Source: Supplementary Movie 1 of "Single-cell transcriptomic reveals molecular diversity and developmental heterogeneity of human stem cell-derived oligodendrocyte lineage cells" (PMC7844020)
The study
The authors knock a reporter (P2A-tdTomato-P2A-Thy1.2) into the end of the endogenous PDGFRα gene of human H9 (WA09) embryonic stem cells, differentiate them towards oligodendrocyte progenitor cells (OPCs), purify reporter-expressing cells and profile them by single-cell RNA sequencing.

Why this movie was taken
It is part of the basic description of the differentiating reporter line (PD-TT), at day 45. Neurospheres are plated on poly-L-ornithine/laminin; the legend places a neurosphere at the bottom of the image. tdTomato, cytoplasmic, reports PDGFRα expression. Single grayscale panel with dark cells on a lighter background; this is probably inverted tdTomato fluorescence, but the paper does not say. No drug treatment is mentioned. Live imaging on an EVOS FL Auto 2 at 37 °C. The legend gives 6 h in total; the methods say one scan every 20 min, which does not fit 60 frames in 6 h, so the frame interval is uncertain. No clock or scale bar.

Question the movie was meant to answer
What do the reporter-expressing cells around a plated neurosphere look like at this stage, and how do their shape and position behave over time?

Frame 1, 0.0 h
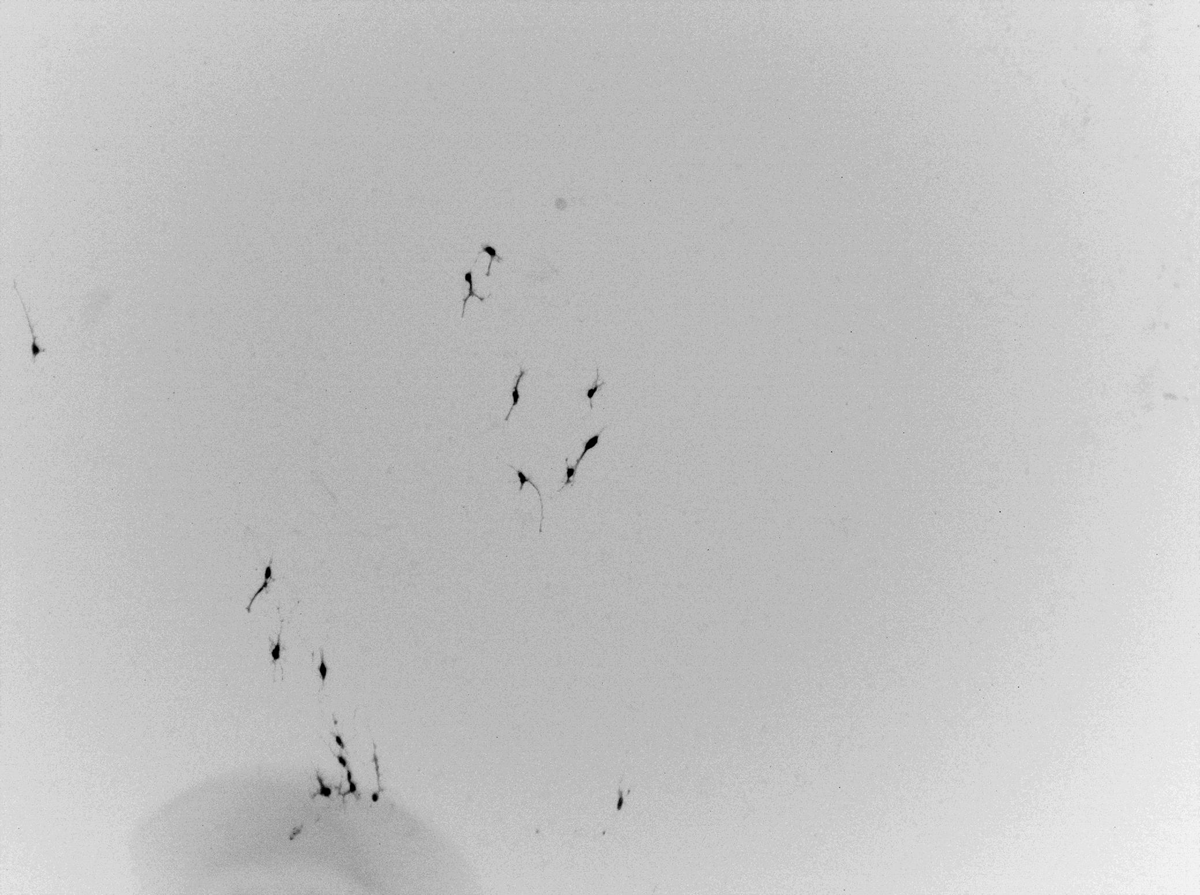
The system is a day-45 human neurosphere, grown from embryonic stem cells and plated on laminin, together with the progenitors that have come out of it. tdTomato is made from the endogenous PDGFRα gene, so it marks cells with an active PDGFRα locus, which at this stage are probably OPCs or their close precursors. Because the 2A peptide releases tdTomato into the cytoplasm, it fills soma and processes; it shows cell shape, not where the receptor sits, and as a stable protein it lags behind changes in transcription. In other work, PDGF-A acting through PDGFRα keeps OPCs dividing and motile, and they migrate by extending a leading process and then drawing the soma after it. The movie asks whether these cells do the same.

Fewer than twenty cells are clearly labelled. Most have a small, compact soma with one or two main processes, some ending in short branches, a bipolar, immature form with none of the dense arbors of a maturing oligodendrocyte. Several cells line up in a file at the sphere's edge, their processes pointing outward, while others lie well beyond it. This arrangement suggests outward dispersal, perhaps along unlabelled cells or fibres, but a single frame cannot show movement. Unlabelled cells would be invisible here, so the open ground may not be empty.

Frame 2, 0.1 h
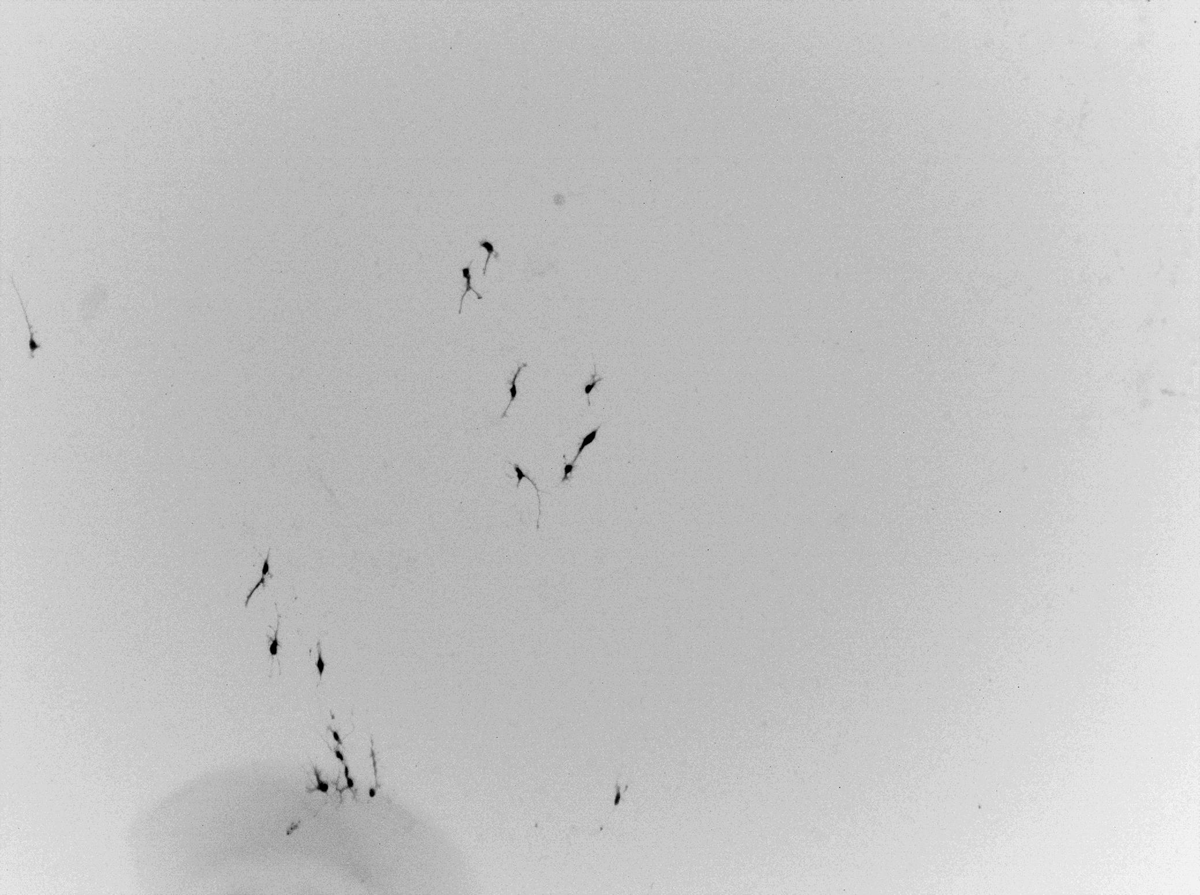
The cells hold both their ground and their shape over this first interval. Every soma, along with the sphere itself, shifts by the same small amount, which is stage drift. Relative to one another the cells have not measurably moved: the file at the sphere's edge keeps its order and spacing, and the outlying cells keep theirs.

The processes are just as steady. The branched body on the sphere's rim keeps its thick outward process and its fine prongs, and the cell with the long curved process keeps the short spur beside its soma. Actin-driven probing of the laminin, which in other OPCs is faster than soma movement, is therefore too slight to see in one frame step here. The main processes persist, so the bipolar shapes are stable on this timescale, and outward dispersal remains untested.

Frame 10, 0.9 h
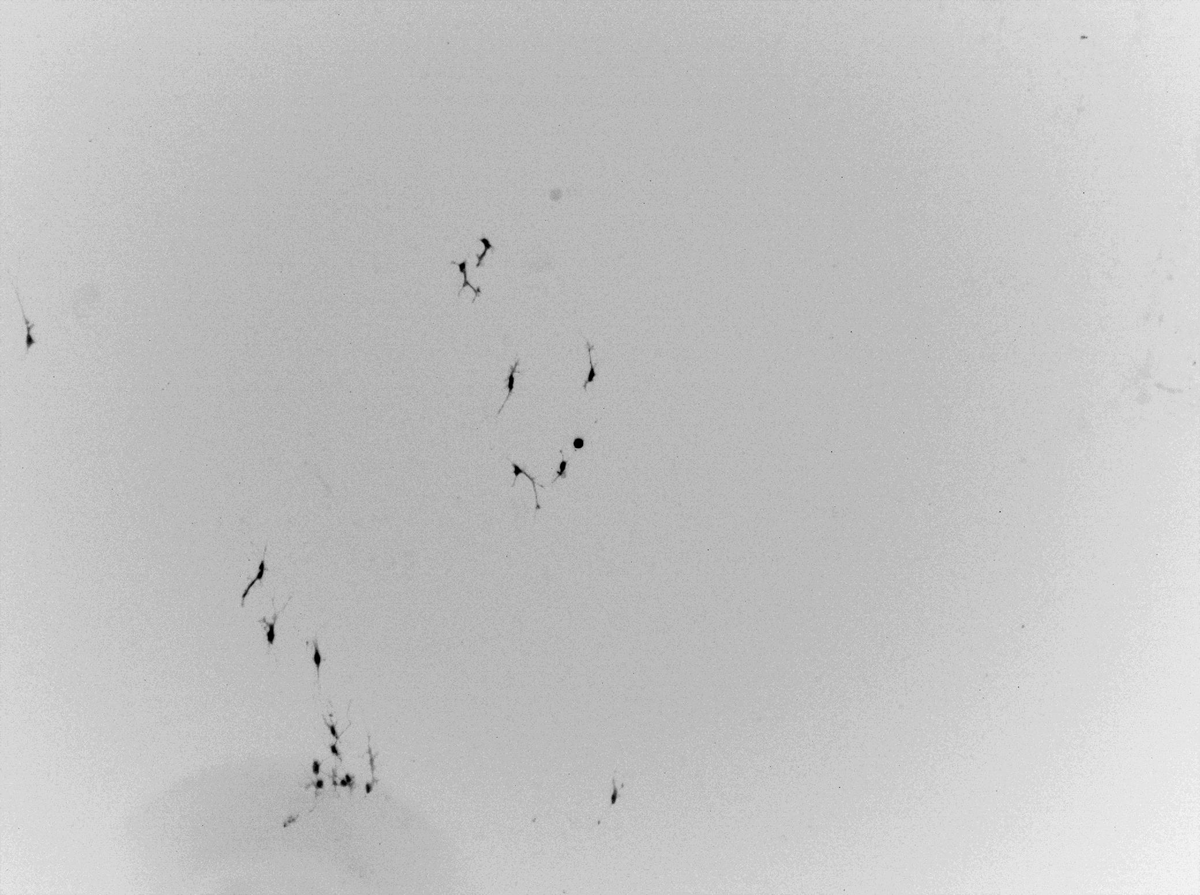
The large spindle-shaped cell among the outlying group is probably entering mitosis. It stays elongated for most of the interval, then over two frame steps passes through a plump ovoid to a compact sphere with almost no visible processes, while its smaller neighbour stays separate and elongated. In other adherent cells, mitotic rounding combines adhesion loss with cortical actomyosin tension and osmotic swelling. Its large soma would suit a G2 cell, but detachment or early death could also look like this; two daughters would settle it.

At the sphere's rim, the single branched body resolves into two somata, one shifting outward. No rounding preceded this, so two overlapping cells moving apart is likelier than division, and my earlier "branched body" was probably a pair.

Elsewhere, process remodelling now exceeds drift and focus: one outlying cell replaces short prongs with a longer outward process, its soma advancing slightly, while the long curved process of another shortens. This fits exploratory extension and withdrawal, with only modest soma movement so far.

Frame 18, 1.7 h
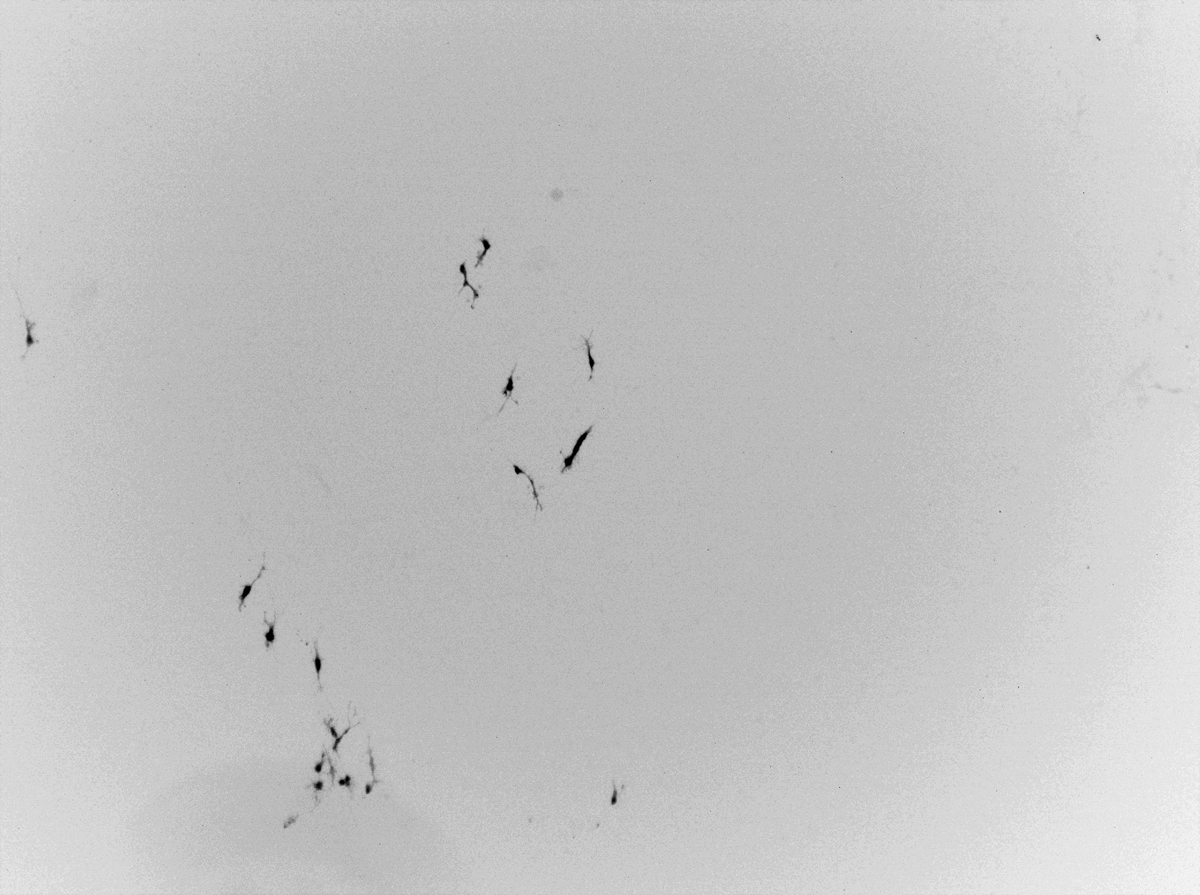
The rounded cell divides. It stays a sphere for about six frames, then between one frame and the next becomes two smaller spheres pressed together, with the smaller neighbour still separate beside them. This is the outcome expected of cytokinesis, and it rules out simple detachment or early death, so a cell with PDGFRα-reporter signal is still cycling. The daughters re-lengthen at once: one frame later the outer daughter, inner daughter and neighbour stand in a row, and within two more frames they run together as one thick spindle, as daughters re-adhere to the laminin.

The outermost cell of the file now shows soma translocation. Its soma moves steadily down the thick process and leaves a thin one behind, as when actomyosin and microtubule motors carry the nucleus into a leading process. It travels back toward the sphere's side, so bipolar cells here can move inward. Another outlying cell's soma advances outward as its leading process shortens, so migration is real but not uniformly outward.

At the rim, the two foremost somata of the crowd draw together into a Y-shaped body with spreading branches; the pair that separated earlier, just behind them, stays apart.

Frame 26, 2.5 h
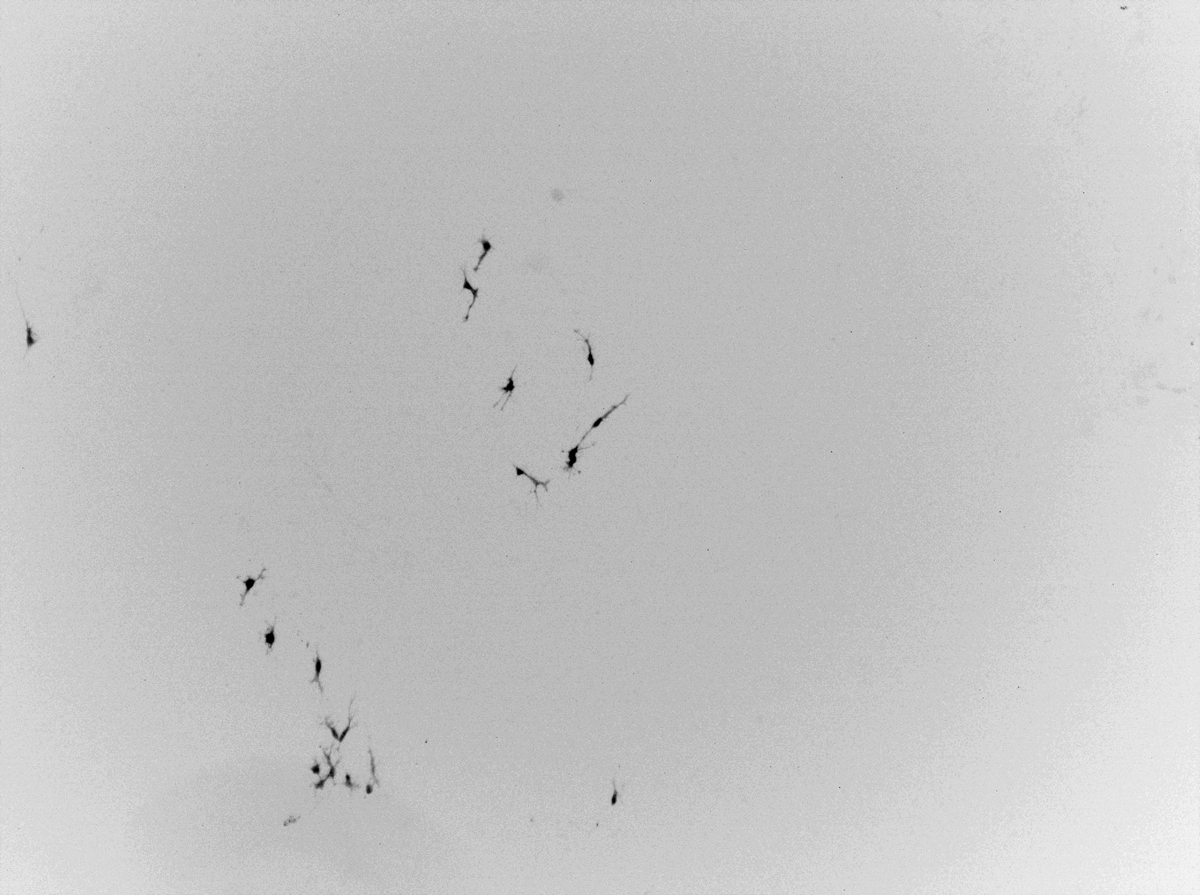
One daughter migrates away from the division site. The thick spindle of three cells first sends a thin process away from the sphere; a slim soma then emerges along that process, leaving a narrow strand back to a heavier, lobed soma that sprouts short prongs. The slim cell comes from the end where the outer daughter lay, so it is most simply that daughter re-adhering and leaving. The heavy body should then hold the inner daughter and the neighbour, overlapping too closely to be resolved.

The outermost file cell partly reverses: its soma returns outward by about a third of its inward step while its process shortens. An outlying cell moves its soma toward the sphere behind a lengthening process. The long curved process forks, loses its old tip and re-extends in a new direction while its soma stays put, probably local actin-driven selection among branches. Inside the rim crowd, a small soma leaves the one beside it and is drawn outward along a thin process, a short two-step move, but no cell leaves the crowd and there is still no net dispersal.

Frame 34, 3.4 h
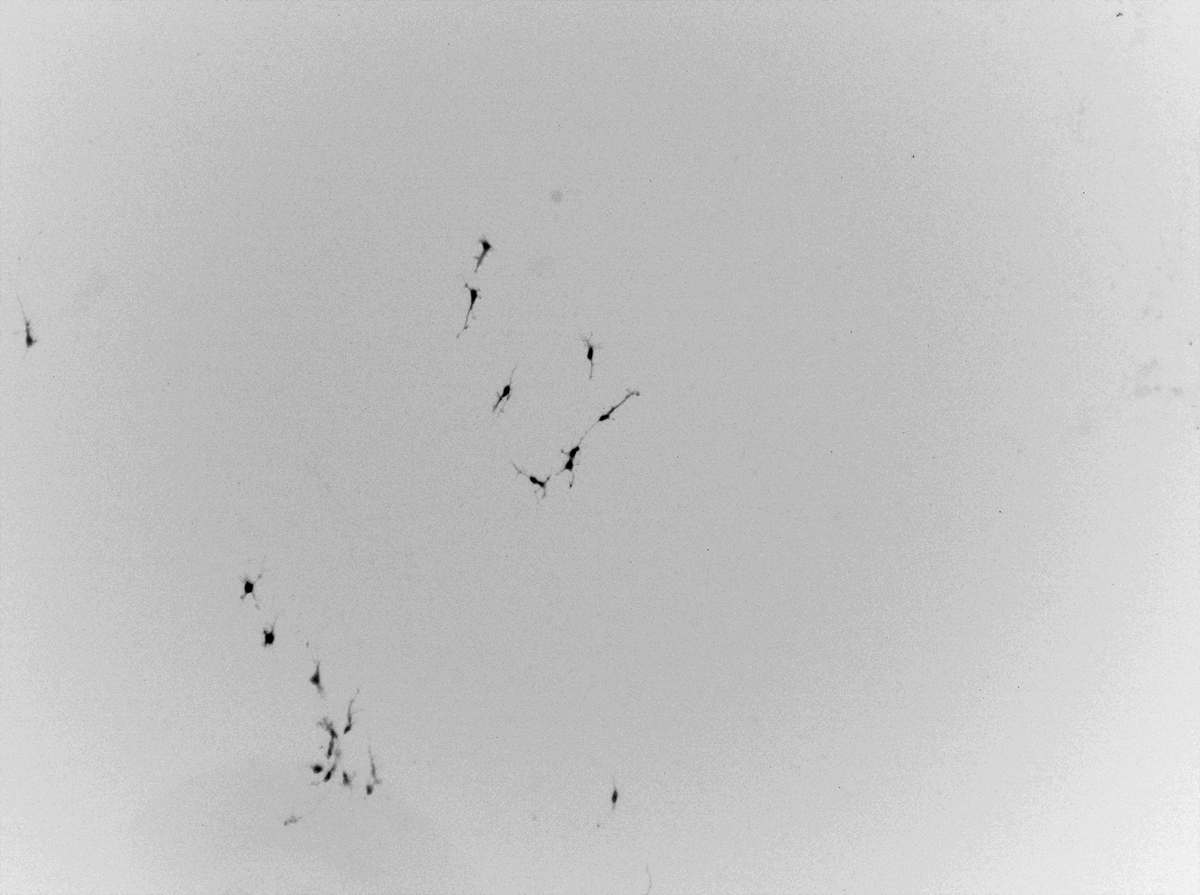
The outlying cells now show the two-step OPC movement most clearly. The cell with the re-extended process keeps its soma at the rear for about half the interval; the soma then lurches forward, stretches along the process for two more frames and gathers close to the branched front, leaving a thin trailing process. This burst fits slow build-up of traction followed by actomyosin-driven nuclear translocation, and the alternation of rest and movement described for cultured OPCs (PMC3648797). It carries the cell sideways toward the dividing cell's group rather than toward the sphere. Two other outlying somata advance gradually inward, and so does the file cell nearest the rim.

The heavy lobed body now looks like two adjoining somata, as expected of the inner daughter and the neighbour. With the slim cell, still moving away on its thin strand, that makes the three cells that division predicts.

The outermost file cell pulls in its thick processes and becomes compact with fine spikes, but is not a smooth mitotic sphere. At the rim, the Y-shaped pair separates: one cell becomes bipolar with an outward process while its partner merges visually with the crowded cells. Directions remain mixed, without net dispersal.

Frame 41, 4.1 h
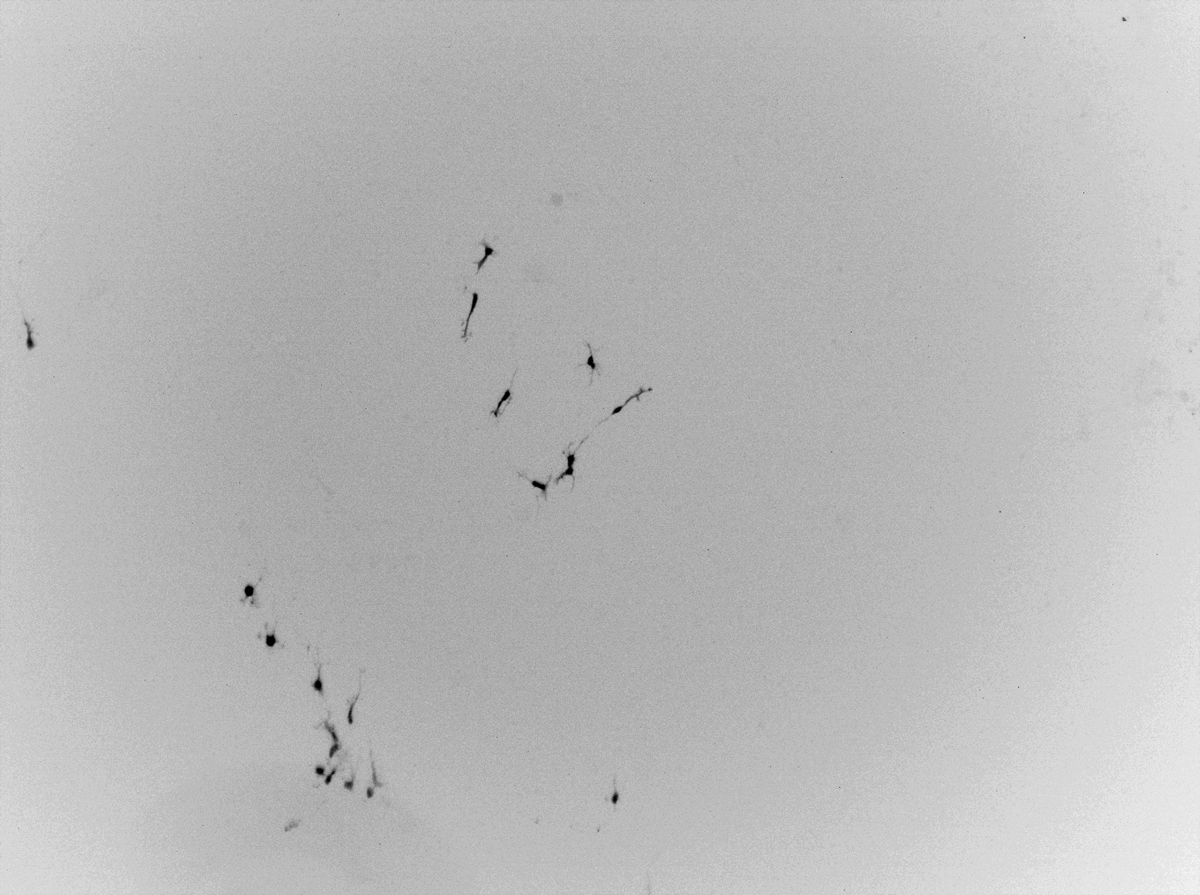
Two cells now make sustained progress away from the sphere. The slim cell advances in step with its leading process: tip and soma travel about the same distance and the trailing strand stretches thinner, as if front protrusion and actomyosin-driven soma translocation were coupled rather than alternating as in the earlier burst. At the rim, the newly bipolar cell's soma moves outward in a few quick frames and its process tip advances by about as much, so the process keeps its length while the cell leaves the crowd; this is the clearest outward step there so far.

Others still move inward. One outlying cell's soma stretches into its sphere-facing process, becoming a smooth spindle as the fine prongs behind it fade, while another's soma shifts sphereward and its single long process gives way to short spikes, probably a pause to resample direction.

The inner daughter and its neighbour resolve briefly as two somata, then merge again, so they remain a close pair in contact or overlap. The outermost file cell stays compact, losing and regrowing spikes without dividing, which favours process turnover over mitosis.

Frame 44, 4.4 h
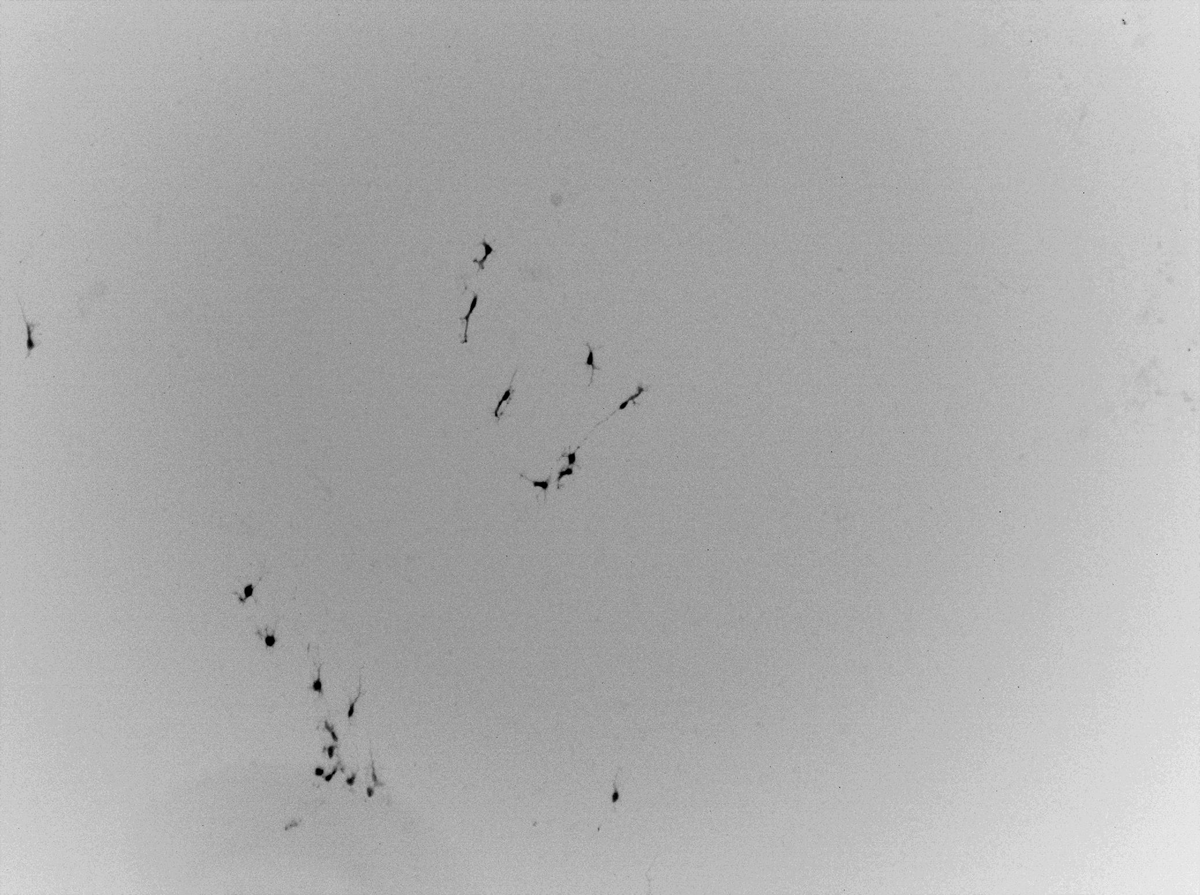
The slim cell has stopped gaining ground at its front while its soma keeps coming forward. Its branched tip pulls back slightly and the soma moves a little further from the sphere, so the leading process shortens as the thin trailing strand persists. This qualifies my earlier "in step" reading: protrusion and soma translocation can uncouple, probably when adhesion at the front weakens while actomyosin still pulls or pushes the soma. The bipolar rim cell does something similar, with its soma edging outward while its process grows no longer.

The close pair behind the slim cell now resolves into two somata lying side by side. With the slim cell this again gives the three cells expected from one division beside one neighbour, although which of the pair is the daughter can no longer be told.

Among the other outlying cells, one loses most of its side spikes and becomes more bipolar, perhaps settling on an axis after its pause, while another curls its sphere-facing process with little soma movement. The outermost file cell becomes more angular and sends prongs sphereward, again without dividing. Overall, shape change exceeds displacement.

